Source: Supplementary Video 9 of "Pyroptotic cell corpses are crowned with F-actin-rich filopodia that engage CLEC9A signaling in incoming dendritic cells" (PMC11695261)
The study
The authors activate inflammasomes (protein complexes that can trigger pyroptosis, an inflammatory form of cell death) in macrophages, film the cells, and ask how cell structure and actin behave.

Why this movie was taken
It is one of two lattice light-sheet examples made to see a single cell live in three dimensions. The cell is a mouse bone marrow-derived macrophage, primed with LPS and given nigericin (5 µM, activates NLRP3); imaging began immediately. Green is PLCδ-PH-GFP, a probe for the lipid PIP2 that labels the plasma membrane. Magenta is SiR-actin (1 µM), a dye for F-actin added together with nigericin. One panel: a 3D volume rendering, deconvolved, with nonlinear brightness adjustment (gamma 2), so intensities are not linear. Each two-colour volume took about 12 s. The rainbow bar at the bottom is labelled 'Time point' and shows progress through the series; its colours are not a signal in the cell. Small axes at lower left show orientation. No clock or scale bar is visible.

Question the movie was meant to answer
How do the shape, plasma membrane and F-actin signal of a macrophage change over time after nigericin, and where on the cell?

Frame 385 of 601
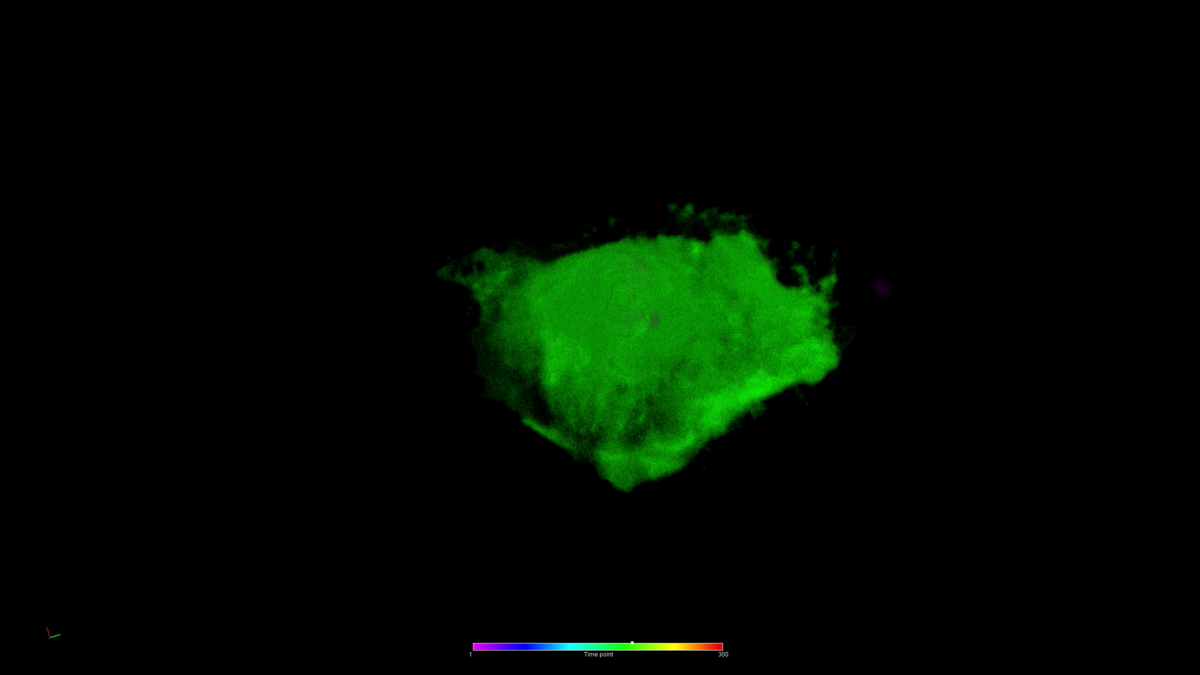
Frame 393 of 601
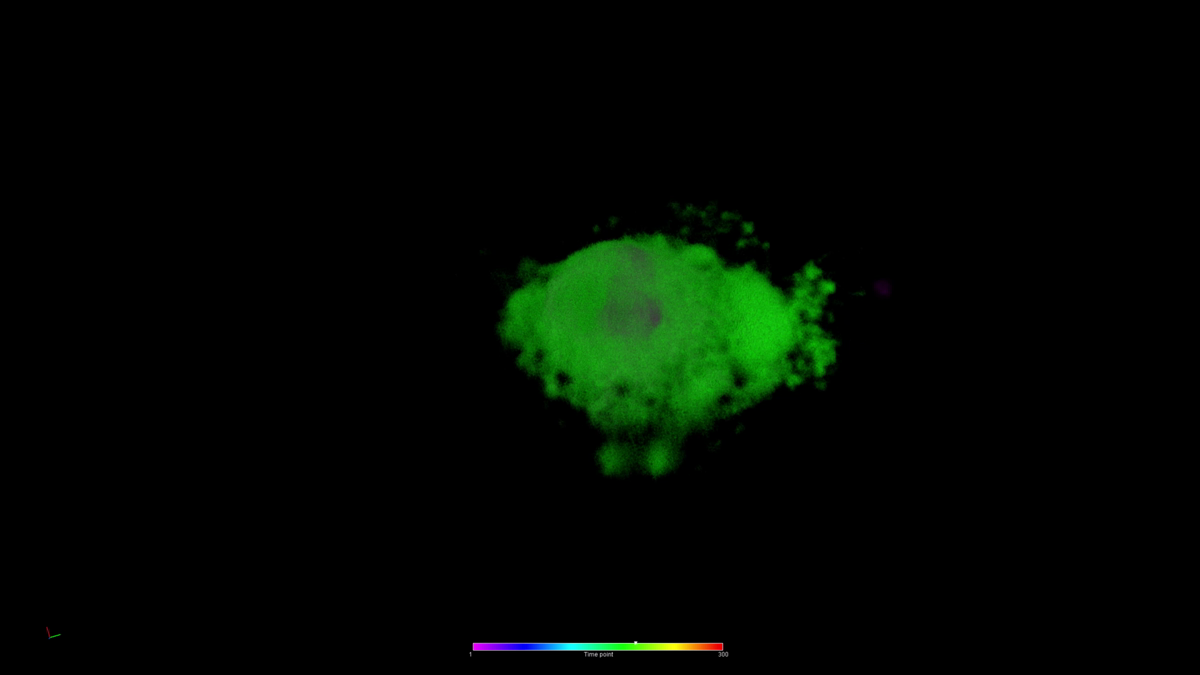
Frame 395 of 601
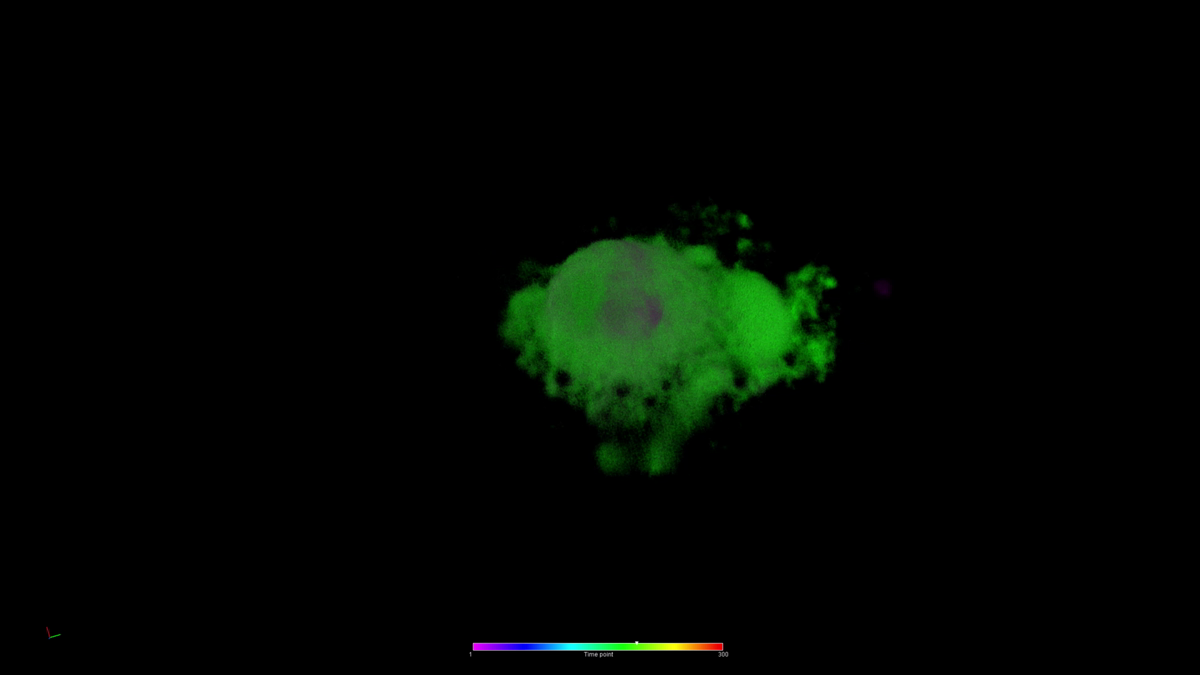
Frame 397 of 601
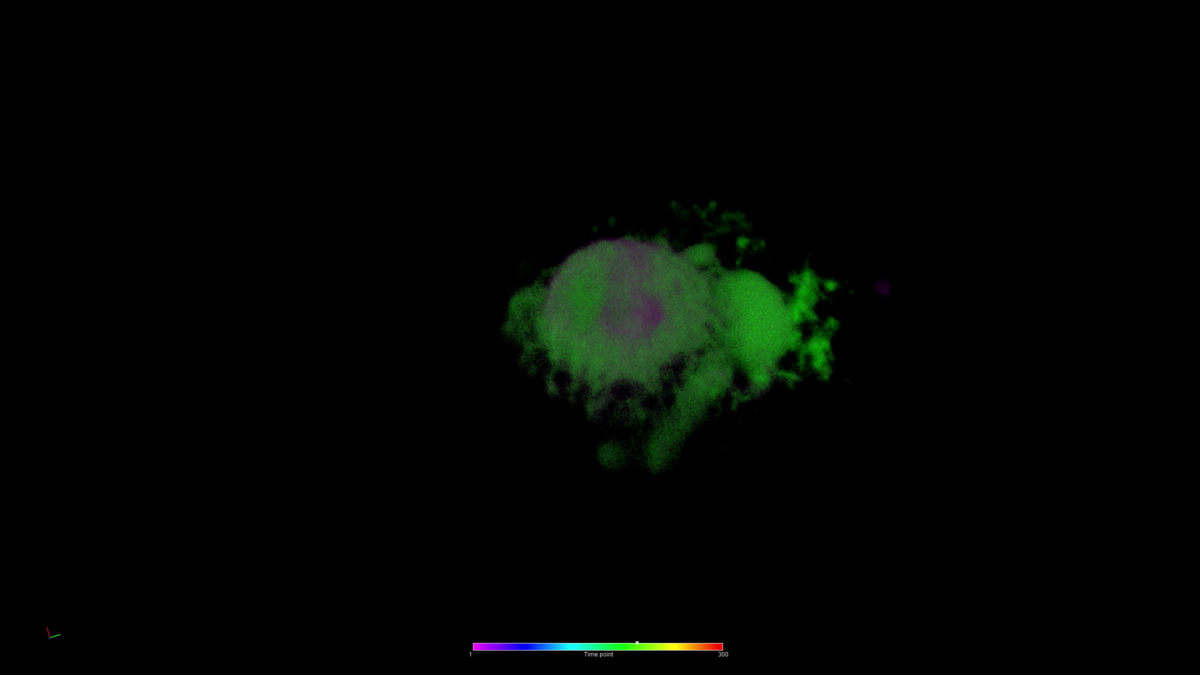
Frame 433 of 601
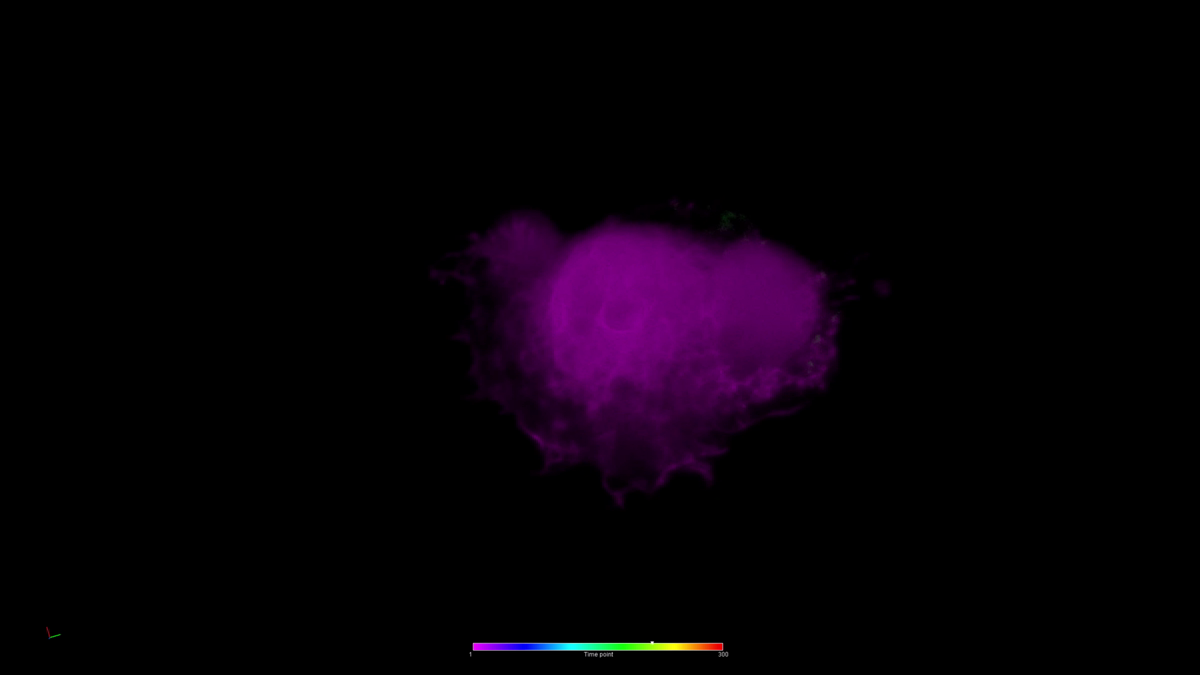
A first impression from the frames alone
The dead macrophage stays fringed with filopodium-like, F-actin-positive spikes for many minutes after lysis. Seen: thin spikes sprout as ruffling stops. Once SiR-actin floods in, pointed strands and a basal mesh appear at the margin. Most hold their positions to the end (about 17 min after lysis), while neighbouring membrane balloons and no active movement remains. Known: the dead cell should have no ATP to maintain actin turnover, and the dendritic-cell receptor CLEC9A (DNGR-1) recognises F-actin exposed by dead cells. Inference: the cell may build bundled actin just before lysis that outlasts the cortex. The corpse would then display F-actin to phagocytes or dendritic cells, making the spikes a functional surface rather than debris. Caveat: SiR-actin derives from jasplakinolide, so the dye itself may stabilise these filaments.

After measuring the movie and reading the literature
Burst macrophages stay fringed with actin spikes
A macrophage dying by pyroptosis puts out thin spikes just before it bursts and the corpse keeps an actin-rich fringe; this was seen again here, and it is the main published result of the paper the movie comes from.

First, the limits. In this movie the spikes that sprout before lysis are not shown to be the strands left on the corpse: 6 of 16 (frame 381) and 8 of 18 (frame 385) coincide with later strands, and only the first set exceeds shifted controls. Nor can a movie of one cell test cause or function.

What is seen. After long ruffling, this macrophage puts out thin spikes: 0-3 outline protrusions up to frame 377 and 12 by frame 385, while GFP has fallen only from 8.18 to 7.73; GFP is nearly gone by frame 403. SiR-actin then fills the corpse and its margin shows a spiky fringe. Between frames 461 and 601, 30 of 40 strands stay in place; rim correlation with the end is 0.53 at 461 and 0.86 at 581, against about zero when shifted. Outline spikes fall from 12-13 to 6-7, partly hidden by balloons. The time after lysis is about 5.5 min by the stamps of Fig. 4a(ii) and about 20 min by Methods, so '17 min' is unsafe.

Other movies. Sprouting before lysis appears in 2 of 4 wild-type movies, one of them (Video 1, LifeAct) without SiR-actin. A spiky corpse fringe appears in 2 of 4, Videos 3 and 8. In Video 3, one cell, 19-23 of 26 pre-lysis spikes carry SiR-actin after lysis (13-18 of 26 in green), beyond all 112 shifts, but for only a minute or two. Video 8's fringe fades with its total signal, so bleaching and real loss are not separated. The Gsdmd-/- movie has almost no dye-flooded area (0.01% against 17.6%), but dye entry needs lysis, so this does not isolate the spikes.

The interpretation is the paper's own headline. It reports filopodia with Myosin-X tips, dependent on gasdermin D and calcium but not on NINJ1, also after other gasdermins and MLKL, phalloidin-positive on corpses to 24 h, and CLEC9A-dependent SYK signalling in dendritic cells. Fig. 4a(ii) is this movie. The phalloidin series largely answers the dye worry. Earlier papers had CLEC9A binding F-actin on necrotic cells.

Verdict: a real fringe, read correctly by the first reader, and already published in the source. What is left is a minor, untested question of whether some strands on this cell are retraction fibres.

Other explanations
1. SiR-actin (jasplakinolide-derived) makes or solely preserves the strands: about 4%. Against: sprouting precedes visible dye entry and occurs in Video 1 without it (1 cell); phalloidin on fixed corpses to 24 h. For: such probes can alter actin dynamics (abstract only); added stabilisation in this cell is untested, as no undyed corpse was followed live.
2. Retraction fibres, or basal cortex uncovered at recoil, as a share of this cell's strands: about 20%; as all of them: about 3%. For: green area falls 81,008 px (377) to 58,353 (393) and spike-to-strand overlap is weak; the paper sees retraction fibres on apoptotic Gsdmd-/- cells. Against: outgrowth and retention in Video 3, Myosin-X tips.
3. Rendering or gamma artefact: about 2%. Against: fixed positions, Airyscan and SEM. Gamma 2 makes appearance times unreliable.
4. Actin-free tethers: about 1%. Against: phalloidin with SEM.
These overlap (2 can coexist with the main account).

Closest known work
Nearest: PMC11695261 (opened; the source), same cell, same finding and same CLEC9A interpretation; nothing of the first reader's claim is left as new. PMC8320529 (opened, passages): DNGR-1 binds F-actin on necrotic corpses, blocked by secreted gelsolin; not about pyroptotic filopodia. PMC6057488 (opened, passages): myosin II strengthens DNGR-1 binding to F-actin of necrotic cells; no spikes. PMC7223366 (not opened, abstract): flagellin in bovine macrophages, early filopodia, later death. PMC12684325 (not opened, abstract): natural-product actin probes alter actin dynamics.

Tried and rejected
First crop missed the left of the cell; redone in a check. A 200-time-point guess was dropped when the bar read 300. One-to-one spike identity in the main movie failed or was inconsistent. LifeAct persistence is not testable because the reporter leaks out. Video 8 fringe loss at frames 92-101 could be bleaching or threshold, since total red falls too, or real loss; not resolved. Video 3's lower retention thresholds in green: 18 of 26 and 13 of 26, so about half to most, depending on channel and threshold.

